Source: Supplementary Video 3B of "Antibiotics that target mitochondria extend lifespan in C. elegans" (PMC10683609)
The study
The authors give adult wild-type (N2) C. elegans drugs that act on mitochondria or metabolism, alone or combined, and follow survival and signs of ageing: body movement, pharyngeal pumping (contractions of the feeding muscle), the autofluorescent pigment lipofuscin, and ATP content.

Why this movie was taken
It belongs to a day-19 set comparing control worms with worms given 250 µM vitamin C, doxycycline plus azithromycin (1 µM each), or all three. This file is most likely the vitamin C alone group; the caption gives only the number, and the text cites 3A and 3B together for control and vitamin C, so the assignment is not certain. Worms are on solid agar plates with FUdR (25 µM, stops eggs hatching) and heat-killed OP50 bacteria. Single panel, transmitted light on an EVOS imaging system, no fluorescent marker. Day 19 is counted from young adult. Frame interval not stated, no printed clock. Scale bar 200 µm.

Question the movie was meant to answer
At this age, does the worm show any body movement or pharyngeal pumping, and how much?

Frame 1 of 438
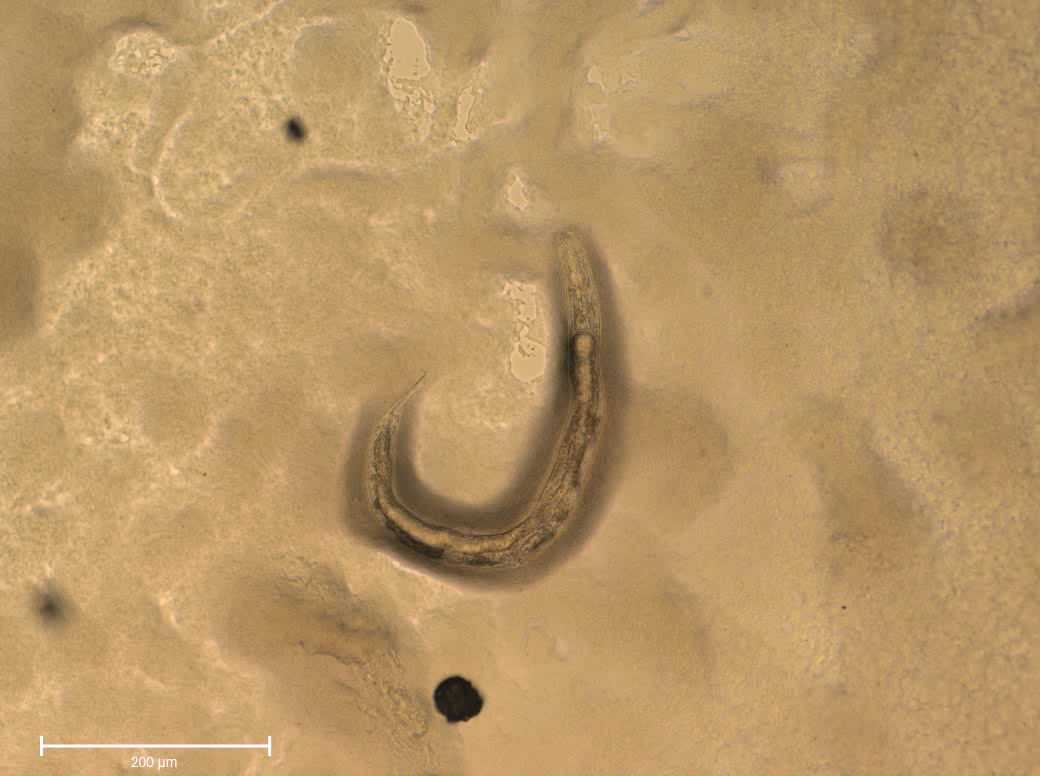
This is one aged C. elegans adult, and the experiment asks whether its two main muscle systems still work. Body-wall muscle, driven by motor neurons, normally bends the worm by contracting on one side while relaxing on the other, and the pressurised cuticle supplies the restoring force. The pharynx is a separate muscular pump with its own small nervous system: it draws in bacteria and crushes them in the terminal-bulb grinder, several times a second in young feeding adults. Both need ATP and calcium cycling, so mitochondrial drugs could affect either, and both are known to decline with age.

The worm lies in a single smooth, hook-like bend, from blunt head to whip-like tail. In the paler head both pharyngeal bulbs can be made out, with the grinder inside the rear one, so pumping can be judged here. The intestine starts just behind it. Its bright centre, probably a widened lumen, is broad at the front and again toward the rear, while in the mid-body other tissue, probably gonad, overlies or displaces it. Thin granular walls, dark clumps and clear gaps beside the body wall fit the gut atrophy and body-cavity yolk pools described in old hermaphrodites (PMC6108400). The body measures about 0.54 mm by the scale bar, half a usual adult, so the bar may be wrong. One posture cannot separate rest, paralysis and death; only movement can.

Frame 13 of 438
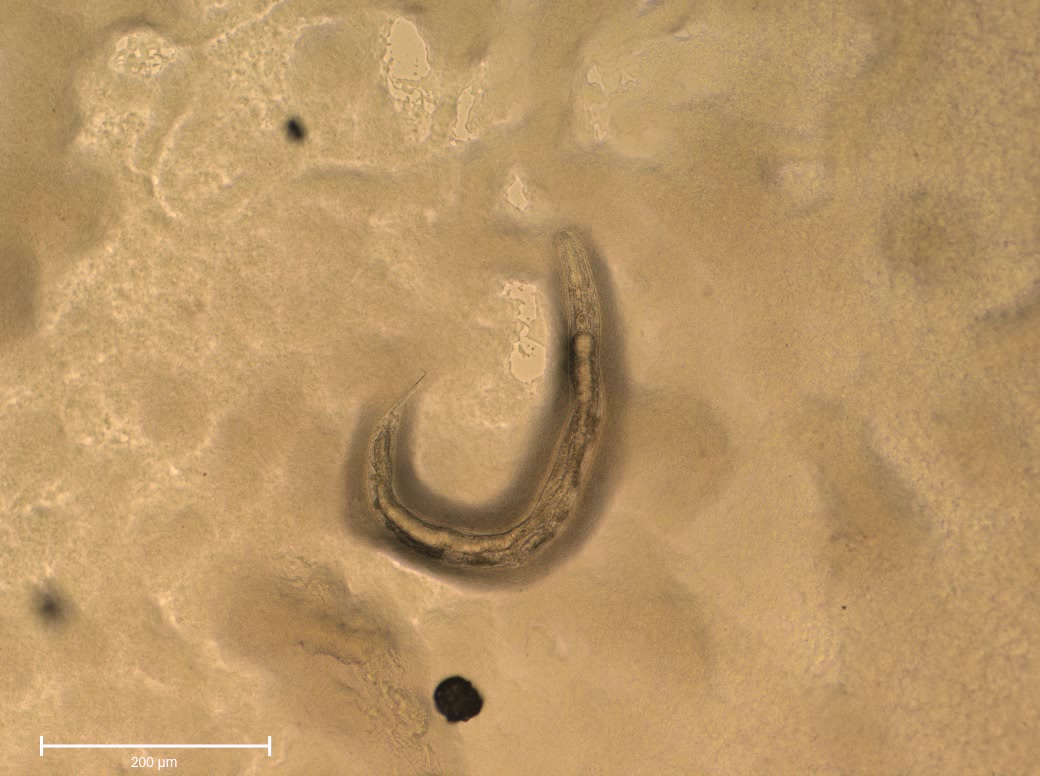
The worm's body-wall muscle produces no detectable bend over these frames: head, mid-body and tail tip keep the same curve, and the whip-like tail does not flick. The intestine also holds still, with no shift of the lumen's rounded front end or its granular margins, so there is no sign of gut contents being squeezed along. In the head, both pharyngeal bulbs keep their shape from each frame to the next, and the grinder does not turn or spread, so the pharynx does not pump here unless the motion is below about a micrometre or shorter than a frame.

This stillness does not yet mean paralysis or death. Old worms are known to rest for long spells and often move only when prodded, and the stretch may be short because the frame interval is unknown. Failing muscle, reduced motor-neuron drive or simple quiescence would all look like this. The intact outline and persistent bend don't decide between them, since a dead worm can also keep its posture.

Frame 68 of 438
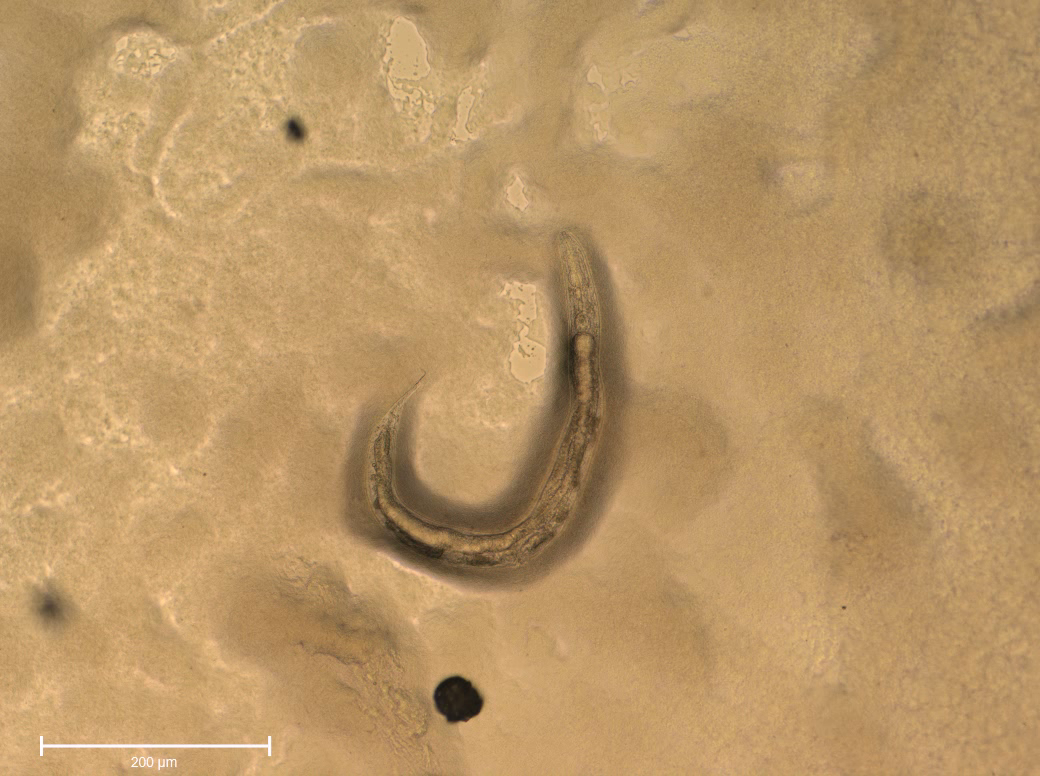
The worm's body-wall muscle still shows no visible bending. The head, mid-body and fine tail tip hold the same curve, and the front end of the intestine stays the same distance behind the pharynx. The head also lacks the small side-to-side foraging movements that active worms usually make, so the neck muscles appear as quiet as the rest of the body. The pharynx makes no contraction in any frame of this stretch: neither bulb narrows, and the grinder keeps its position. A pump would have to be smaller than about half a micrometre, or faster than one frame, to escape notice.

The longer stillness weakens the idea of a momentary pause between movements, but it still fits prolonged rest, loss of neuromuscular drive or death. At ordinary video rates, this stretch would last only seconds, too short to expect even one defecation contraction, which young adults make roughly every 45 to 50 seconds. The unchanged intestine therefore says little about whether that rhythm survives.

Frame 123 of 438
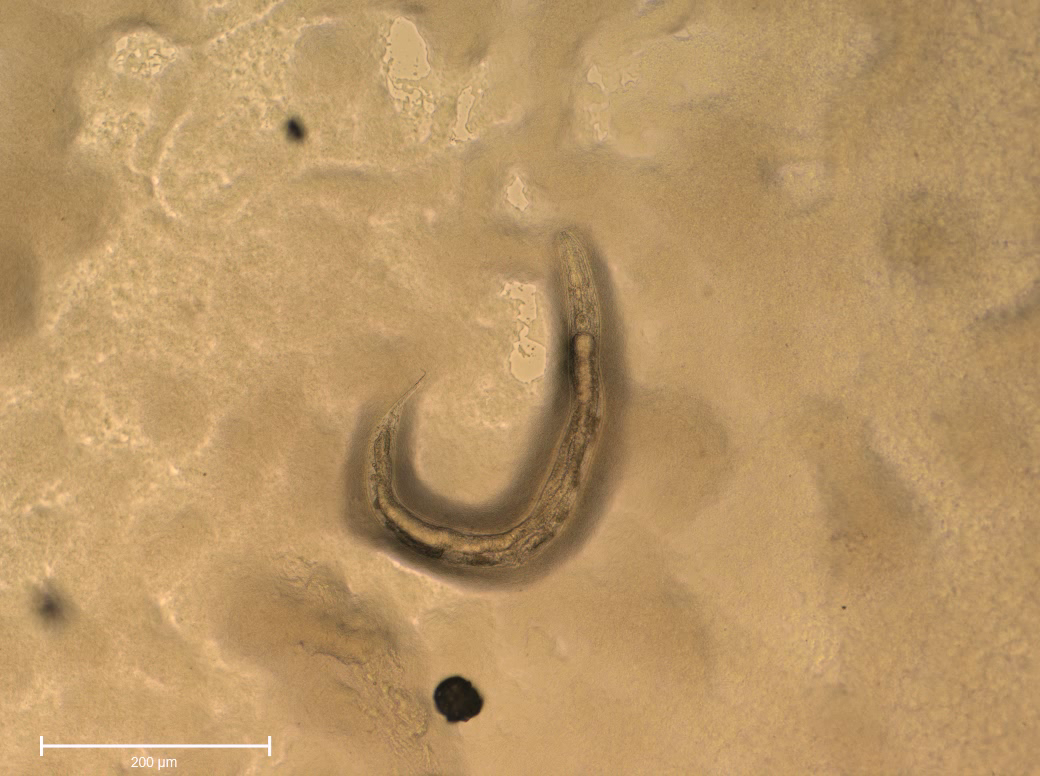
The worm's body-wall muscle and pharynx again show no detectable movement: the head, body bend and tail tip stay put, and the pharynx and front of the intestine hold their positions relative to each other. The body doesn't shorten progressively either. In other work, dying worms show a transient wave of body-wall contraction that shortens the body and drives the pharynx back into the intestine (PMC5863043). Here the terminal bulb stays clear of the gut, so the worm is not going through that phase, though it could be well before it or, because body size recovers afterwards, past it. Rest, failed neuromuscular drive and earlier death all remain possible.

The worm's proportions suggest that the scale bar, not the animal, is wrong. The head-to-intestine distance is about 90 µm by the bar, whereas an adult pharynx is usually nearer 150 µm. Other adults in the study also measure only 0.6-0.7 mm, and egg-like ovals in one of its other movies measure about 28 by 17 µm instead of the usual 50 by 30. The same factor of about 1.75 would give this worm an ordinary adult pharynx and a length near 0.95 mm.

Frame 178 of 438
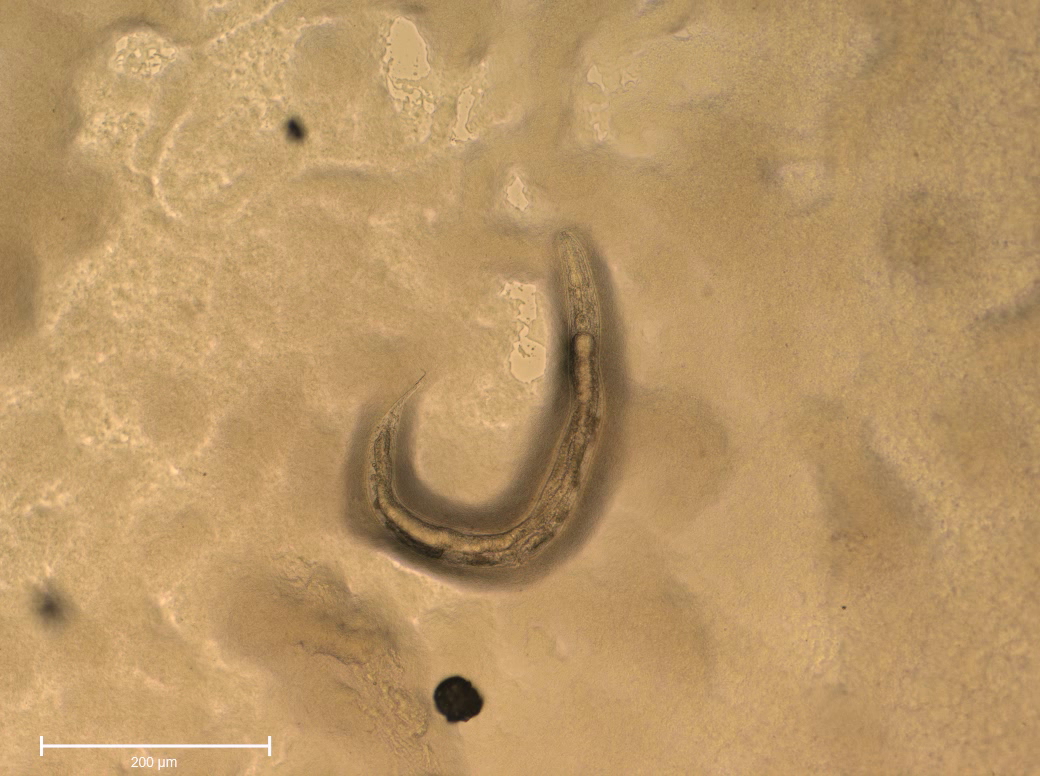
The worm's neuromuscular systems remain visibly silent: body-wall muscle makes no bend, the tail tip does not flick, and neither the pharynx nor the front of the intestine shifts detectably. Because the tail is thin and should be easy to deflect, even feeble posterior contractions might show there, so its stillness argues against weak, continuous movement as well as full crawling, unless the tail is stuck to the agar.

The unbroken quiet of the pharynx rules out sustained, young-adult-like pumping. A pharynx cycling several times a second should show both contracted and relaxed states, yet both bulbs and the grinder keep one state in every frame. Occasional pumps of ordinary size are also absent from this stretch. A very slow pumper could still pause for longer than the recording, whose duration is unknown. The absence of both outputs fits deep quiescence, failed excitation or muscle function, or death. It cannot identify a mitochondrial cause or a vitamin C effect from this one worm.

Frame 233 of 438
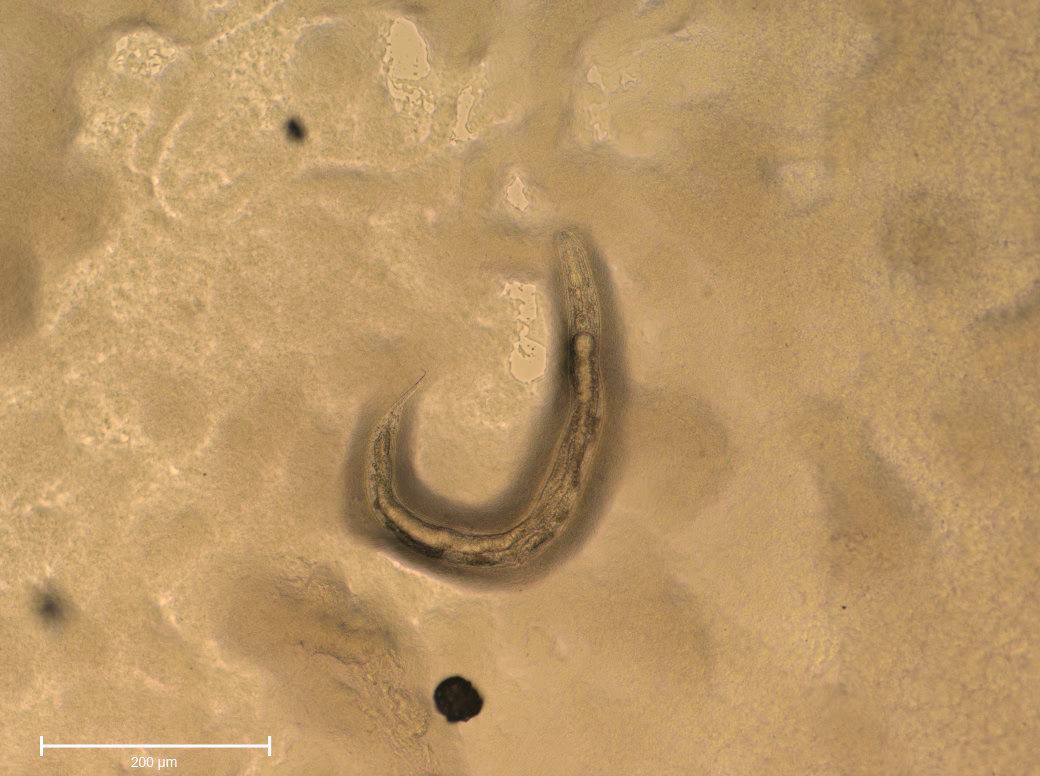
The worm's body-wall muscle and pharynx still produce no visible movement: the head, tail tip, body curve and front of the intestine keep their positions throughout. Just past halfway through the movie, no muscle group has given a detectable contraction.

The dark border hugging the body is probably the meniscus of a thin water film, whose surface tension is known to press worms against agar. An old worm with weak muscle might generate some force yet fail to shift its trunk or free its tail. The pharynx works inside the cuticle and doesn't have to overcome that film, so its quiet is harder to explain by external resistance. Low feeding drive on heat-killed bacteria could still reduce pumping, and a very slow pump rhythm could leave a gap as long as this one, so quiescence, neuromuscular failure and death all remain possible.

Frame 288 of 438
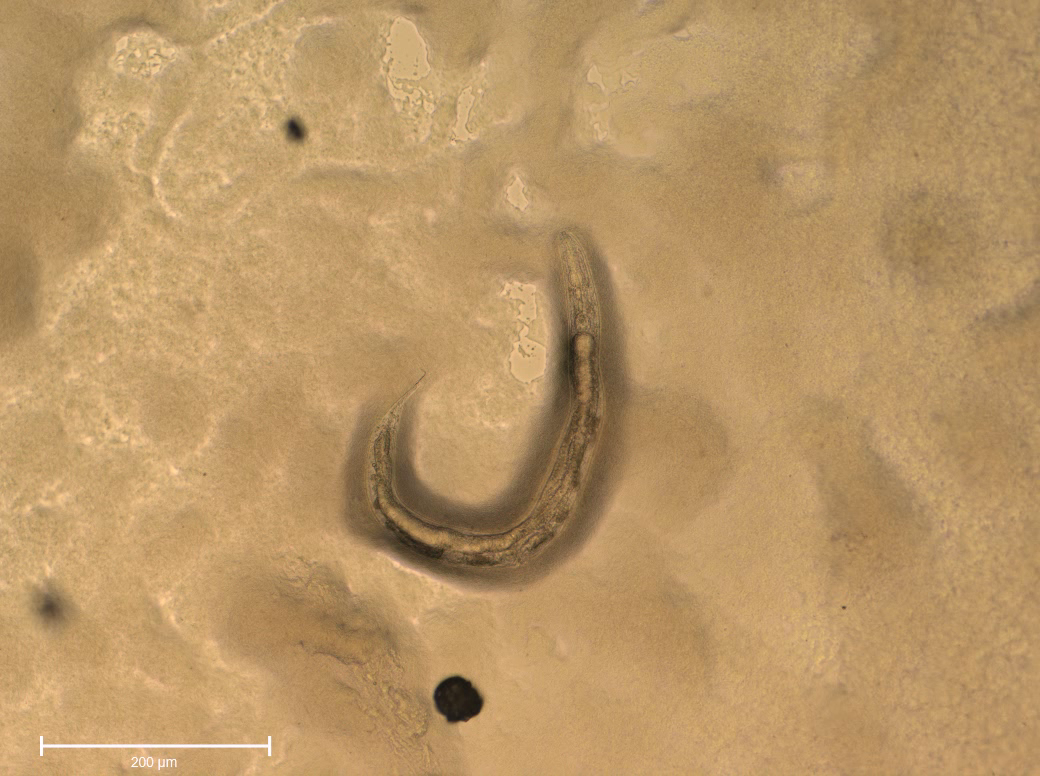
The worm's neuromuscular systems stay visibly silent: the body-wall muscle makes no bend at the head, trunk or tail tip, and neither pharyngeal bulb contracts in any frame.

The front of the intestine adds a little indirect evidence. The pharynx attaches to it through a small valve, so strong pumps would be expected to tug or jostle the nearby gut, yet the rounded front of the bright lumen stays in place. That agrees with the still bulbs and argues against pumping by parts of the pharynx that are harder to see. The fixed curve needs no ongoing muscle contraction either, because the cuticle, body pressure and surrounding water film could probably hold it passively. The stillness therefore continues to fit deep quiescence, neuromuscular failure or death, and without a touch test these remain unresolved.

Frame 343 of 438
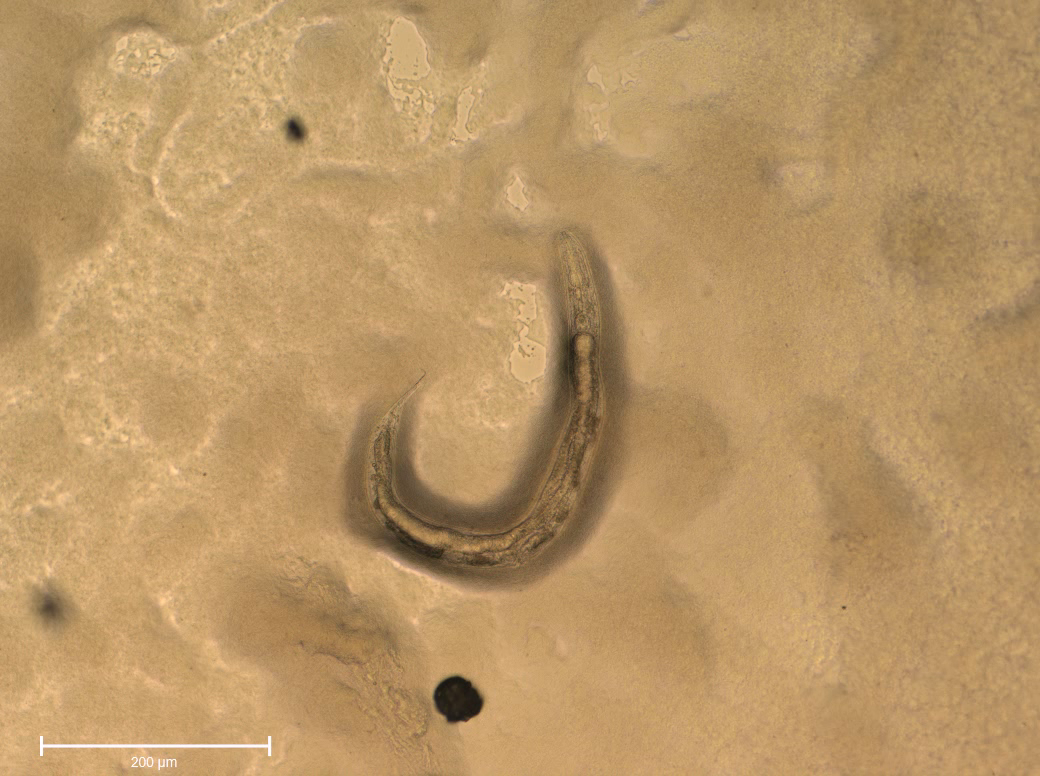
The worm's body-wall muscle and pharynx remain without detectable contraction: the head, trunk and fine tail tip keep the same curve, and the pharyngeal region shows no alternation I could call a pump. The worm differs no more between these moments than the inert lawn around it, so I find no residual motion to assign to muscle.

The granular margins of the intestine also keep their pattern and sharp edges, with no visible swelling, leakage or spreading breakdown. This makes active tissue collapse during the interval unlikely, but it isn't a sign of life, because a recently dead worm could look just as stable over a short recording. With about three-quarters of the movie past, the worm shows no spontaneous motor output at this resolution. That measures what its muscles did, not what they could do if prodded, so deep quiescence, neuromuscular failure and death stay open.

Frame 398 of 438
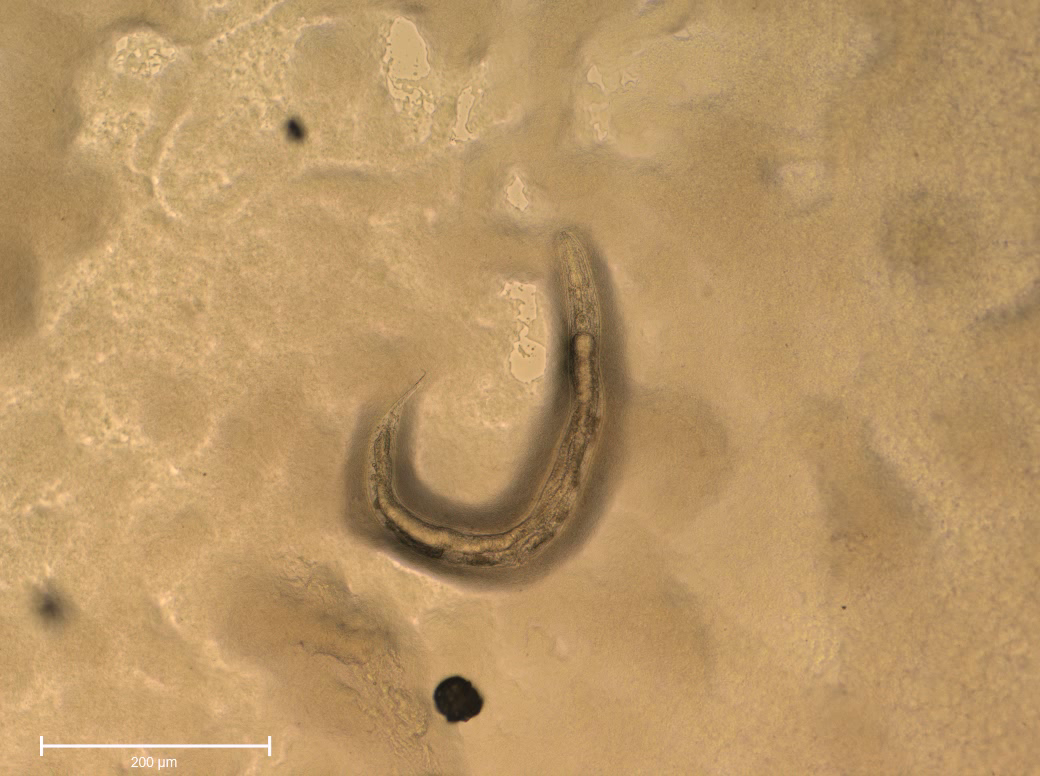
The worm's body-wall muscle and pharynx again give no detectable contraction. The head, body curve and fine tail tip keep their positions, and the pharynx and front of the intestine stay fixed relative to each other.

With about nine-tenths of the movie past, the useful point is that both outputs are silent together. The pharynx has its own nervous system, so a fault confined to the locomotor circuit or body-wall muscle should leave it working. Its muscle can make a rhythm of its own, and pumping survives laser killing of the pharyngeal neurons, but it stops when the whole nervous system is silenced, because the muscle needs a background of acetylcholine (PMC4791602). One general loss of neuronal drive could therefore silence both systems, as could sleep-like quiescence, in which the neurons ALA and RIS suppress movement and ALA also stops pumping (PMC12205622). A body-wide energy failure, death, or separate failures of two ageing muscles would look the same. These frames do not report ATP or responsiveness, so they cannot choose among these.

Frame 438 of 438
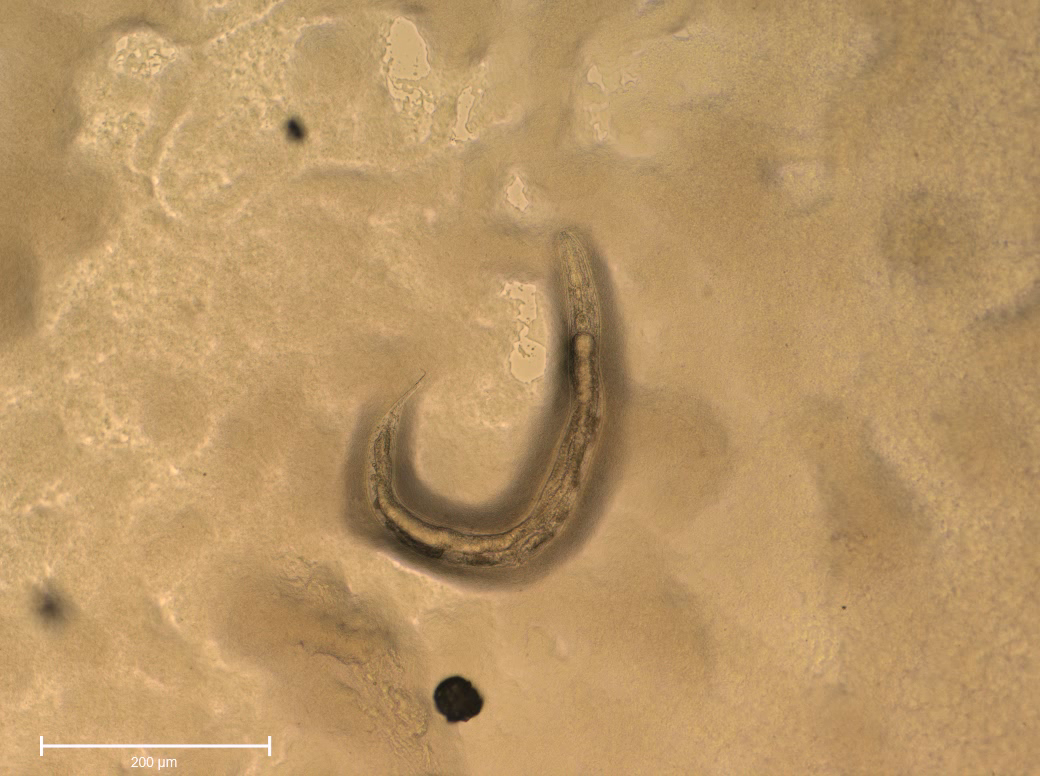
The worm ends the movie as it began, with no detectable output from body-wall muscle or pharynx. The head, body curve and tail tip hold their places to the last frame, and the front of the intestine does not shift behind the pharynx. The answer for this animal is therefore no spontaneous body movement and no pharyngeal pump in any frame, although motion below about half a micrometre, or pumps spaced more widely than the recording, aren't excluded.

In other work, wild-type pumping falls between days 3 and 13 of adulthood, when fewer animals pump at all (PMC9923420), and median lifespan is about 20 days (PMC6108400), so this silence is within the range of ordinary ageing. Within the day-19 set, the worm in 3A, probably the control, is just as still, whereas the worm in 3C crawls and the one in 3D bends one end of its body. If this is the vitamin C worm, it shows no obvious preservation of motor function, but one animal of uncertain group cannot show that the drug failed or did harm. A touch response or longer recording could reveal surviving neuromuscular function; without either, quiescence, neuromuscular failure and death remain unresolved.

